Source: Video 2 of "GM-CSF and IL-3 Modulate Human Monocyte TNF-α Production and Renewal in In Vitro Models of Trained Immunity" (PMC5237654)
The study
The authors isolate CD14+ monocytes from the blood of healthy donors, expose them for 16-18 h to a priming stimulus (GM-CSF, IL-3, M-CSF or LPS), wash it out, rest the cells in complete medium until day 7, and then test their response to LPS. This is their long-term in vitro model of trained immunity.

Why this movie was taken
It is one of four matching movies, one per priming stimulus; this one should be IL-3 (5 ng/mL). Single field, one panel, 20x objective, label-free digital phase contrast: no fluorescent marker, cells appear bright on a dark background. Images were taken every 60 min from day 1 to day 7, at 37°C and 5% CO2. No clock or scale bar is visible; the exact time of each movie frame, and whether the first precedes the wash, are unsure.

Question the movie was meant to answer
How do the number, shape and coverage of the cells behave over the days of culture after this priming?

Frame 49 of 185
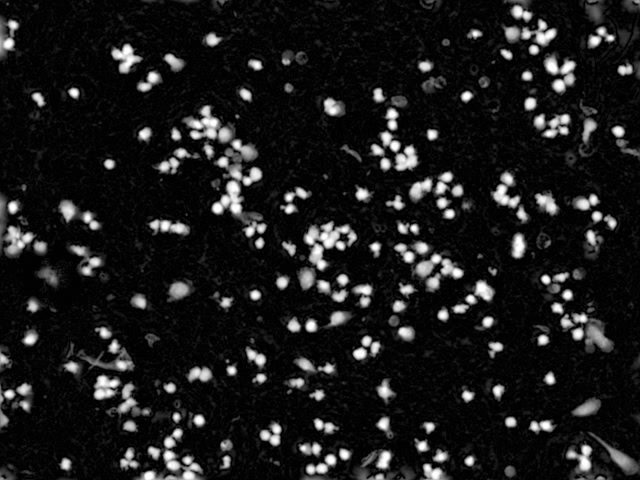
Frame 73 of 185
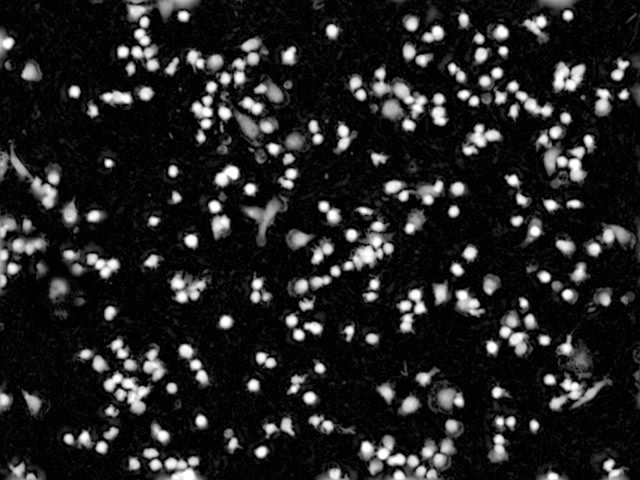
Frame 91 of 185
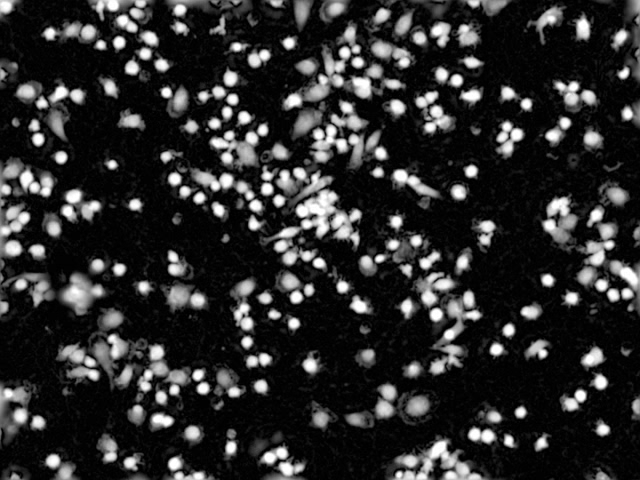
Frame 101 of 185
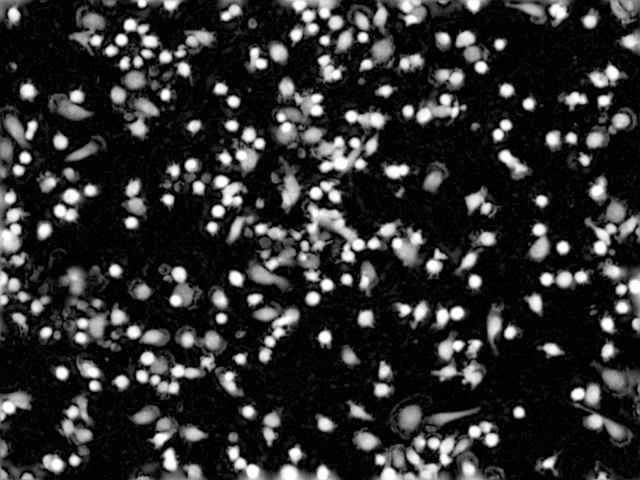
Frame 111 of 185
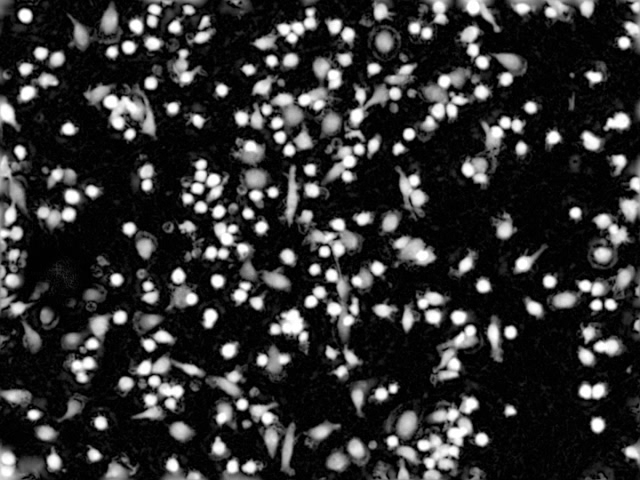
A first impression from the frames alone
Cell number rises about 1.7-fold after a silent first phase in cells usually thought non-dividing. Number is level early, climbs from about 245 to 420, and levels off near frame 151. Settling should be finished by then, so delayed proliferation of a responsive subset is the leading inference. Monocyte proliferation under colony-stimulating factors is known for a minority. Seeing it days after a washed-out pulse would suggest a retained program or autocrine growth factor. No mitosis is resolved.

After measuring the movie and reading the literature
Washed-out IL-3 pulse leaves monocytes multiplying days later
In the one field filmed after a short IL-3 dose, the number of human monocytes stays flat for the first stretch and then rises about 1.8-fold, as also happens after GM-CSF but not after M-CSF or LPS; the source paper already reports this expansion, and cell division itself is not seen.

Blood monocytes are usually thought not to divide. The first reader saw their number stay level and then rise about 1.7-fold, and suggested delayed division after a washed-out pulse. No division assay exists for this movie, and the images, about four hours apart if the movie spans six days, cannot show mitosis. Division is therefore inferred throughout.

The rise is real in the one IL-3 field. Count goes from 247 to 447, 1.8-fold, at two detector scales and after brightness matching. A finer detector gives 2.35 because it splits long cells. All four quadrants gain. The flat start holds at all three scales, and the fits place the break at frames 35-40. The levelling near frame 151 is weaker: growth slows, but a true plateau is not established, and covered area keeps rising.

The sister movies serve as controls, one field each. GM-CSF rises 1.75 to 1.85-fold at the same two scales. M-CSF stays between 0.88 and 1.08, and LPS falls to about 0.75 from a similar starting density. Against a simple story, the GM-CSF field climbs from early on, and the M-CSF field gains briefly before falling back. In the LPS field bright objects increase late while the total falls.

Net proliferation explains this best, at about 80%. Survival cannot lift number above its start. Late settling would have to follow a flat first phase and favour two treatments; no supernatant was counted, so it is not excluded. Migration would have to reach every quadrant. Whether only a subset divides, and whether a retained program, an autocrine factor or leftover cytokine drives it, is untested.

The source paper reports the result. It states that GM-CSF and IL-3 priming cause monocyte renewal and more cells and cites these videos. Figure 5 plots covered area in 15 fields over eight experiments, Figure 6 shows dependence on c-Myc, Figure 7 tests kinase inhibitors, and Figure S10 metabolic inhibitors. Area in M-CSF and LPS wells also rises by day 4, a warning that area is not number. Outside the source, the nearest paper I opened shows by dye dilution that a proportion of human monocytes divide in IL-3; an earlier one defines a proliferative subpopulation in M-CSF.

What the count adds is a flat first phase, in one IL-3 field of one. The finding is sound, already published, and scores low.

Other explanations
1) Late settling or re-attachment of floating cells (about 10%). For: blurred bright blobs are present; the M-CSF field also gains briefly (about 155 to 183 by frame 45). Against: flat start then a rise over days; no sustained gain in the M-CSF or LPS fields. My blurred-blob measure grows (0 to 0.031) rather than falling, but brightness and crowding also raise it, so it is weak evidence. Whole-well or supernatant counts were not made.
2) Net migration into the field (about 6%). For: single field, motile cells. Against: 4 of 4 quadrants and the centre gain; GM-CSF field too; the paper's 15-field area rises. Whole-well counts are not available.
3) Counter or brightness artefact as the whole cause (under 4%). For: brightness rises; the fine detector over-splits and even gains late in M-CSF (6.3 +/- 0.6 per image). Against: 1.8-fold at the two coarser scales and after brightness matching; the same counter falls in LPS.
4) Better survival alone: cannot lift number above its start, though it may widen the gap from LPS.

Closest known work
PMC5237654 (source, opened): same movie, same claim; lacks a count curve and a division assay. PMC11188303 (opened) is the nearest other paper: IL-3 at 5 or 10 ng/mL, M-CSF, and some with GM-CSF, make a proportion of human monocytes divide by CellTrace dilution; differs in that no washed-out pulse is described. PMC2688256 (opened): CFSE-defined proliferative human monocyte subpopulation in M-CSF over 9 days; differs in cytokine and exposure. PMC10154211 (abstract only): MafB-restricted mouse monocyte proliferation in vivo. Left as new: only the flat start before the rise in one IL-3 field.

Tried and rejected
Close pairs as a sign of recent division: they fall relative to random in Videos 1 and 2 as cells enlarge; uninformative. Object area: grows in M-CSF too, so area alone cannot show division. Peaks brighter than 130 in Video 4 rise late (89 to 163 between frames 136 and 181) although its total count falls; cells there look brighter and blurred, so a brightness-gated count was rejected as a control. Mitosis search not possible at about 4 h per image. A final plateau in number was tested and not established. Searches for a transient-pulse result outside the source found none in titles or abstracts; limited search.

